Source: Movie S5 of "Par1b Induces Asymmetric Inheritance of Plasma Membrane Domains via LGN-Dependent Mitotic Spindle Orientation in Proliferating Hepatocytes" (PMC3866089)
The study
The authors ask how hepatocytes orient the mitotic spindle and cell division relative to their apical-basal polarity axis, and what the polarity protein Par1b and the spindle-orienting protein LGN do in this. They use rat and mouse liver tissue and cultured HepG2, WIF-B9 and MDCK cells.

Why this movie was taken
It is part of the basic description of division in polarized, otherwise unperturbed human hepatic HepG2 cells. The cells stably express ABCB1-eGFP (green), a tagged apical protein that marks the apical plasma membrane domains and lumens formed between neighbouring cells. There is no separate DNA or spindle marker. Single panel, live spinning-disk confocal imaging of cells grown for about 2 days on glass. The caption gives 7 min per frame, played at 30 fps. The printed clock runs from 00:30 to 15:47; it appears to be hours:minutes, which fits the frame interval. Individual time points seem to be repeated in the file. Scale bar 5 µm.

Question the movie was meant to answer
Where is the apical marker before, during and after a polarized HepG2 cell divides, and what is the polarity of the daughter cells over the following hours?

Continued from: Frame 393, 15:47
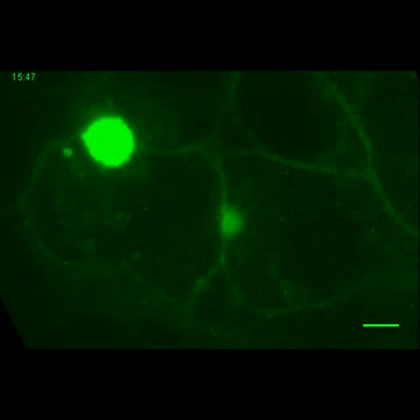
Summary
HepG2 cells build a shared apical lumen within a lateral contact and keep ABCB1 concentrated there, probably with the help of tight junctions and endosomal traffic. From 00:30 to about 10:11 the cell beneath the lumen changed shape repeatedly around a dark, puncta-free centre that was probably its intact nucleus, and ABCB1-carrying membrane came and went below the lumen, most strikingly around 04:07–04:35. The nuclear outline then narrowed (10:18), blurred and filled with puncta (10:25–10:32) while the cell compacted, which probably marks nuclear envelope breakdown and mitotic entry. A furrow began at 10:53, was deep at 11:00, and its waist was nearly closed at 11:07. The cell rounded only partly, and the lumen stayed on its neighbour contact throughout. The furrow passed well to one side, so the near-end daughter kept the whole visible lumen. Cortical tension and an actomyosin ring probably drove these changes; neither is labelled.

A dark zone, probably a new nucleus, was distinct in the near-end daughter by 11:28 as the daughters zipped together, and they re-spread by 12:10 while the inherited lumen shrank to about 5 µm and later recovered. ABCB1 gathered on their shared membrane from 12:38, formed a bulging patch by 13:06 and filled a saturated oval at 13:41. It fell in steps to less than half by 14:44, recovered by 14:58–15:05 and persisted more faintly at 15:47.

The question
The movie answers this clearly for the visible lumen and partly for daughter polarity. Before division, ABCB1 is concentrated in one lumen on the neighbour contact (00:30, 09:22). During division it stays there, without visible dispersal or furrow enrichment (10:25–11:07). Afterwards the near-end daughter keeps that lumen (11:28), and a second ABCB1 domain forms between the daughters (12:38–13:41, still present at 15:47). Inheritance is therefore unequal, but both daughters end up bordering apical membrane.

This is one division. Saturation hides ABCB1 exchange, and no open new lumen is resolved. The far daughter's outer end leaves the field, so another apical domain there cannot be excluded. A bright body at the field edge around 04:07–04:49 lies about 5 µm beyond the cell's far corner and does not visibly touch it, so it is weak evidence for one.

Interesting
1. The new domain appears about 1.6 hours after furrowing, as one focus in the lower part of the join, after an earlier brightening of the join (11:42–12:10) had faded. The midbody may mark the site, as in MDCK cells (PMC4976216); in hepatic Can 10 cells Par3 and ZO-1 reach the midbody before abscission (PMC8637150). It remains a guess here because no midbody is visible. Imaging a midbody marker with ABCB1 and cutting the bridge by laser would test it.

2. The new domain brightens, dims and recovers (13:41–15:47), and the inherited lumen also changes size. Contrast of the surrounding contacts does not follow the new domain's swings, so whole-field focal drift is a weak explanation, but local tilt is not excluded. Young lumens may cycle between filling and leakage, between delivery and endocytosis, or contract; canaliculi in HepaRG and primary hepatocytes contract spontaneously every 20–30 min through myosin (PMC4867683), somewhat faster than most swings here. Confidence is low to moderate. Fast z-stacks, a luminal dye, and Rab11, dynamin or ROCK inhibition would separate these.

3. The meshwork beneath the lumen expands as the lumen flattens (03:46–04:07), but it stays in place while the lumen re-expands (04:14–04:35) and clears only later (04:42–05:52). A simple exchange of membrane between the two would predict a tighter coupling, so a separate endosomal pool or a tilted membrane sheet is at least as likely. Confidence is low. Unsaturated volumetric imaging, photoconvertible ABCB1 and Rab11 co-labelling would show whether membrane moves between them.

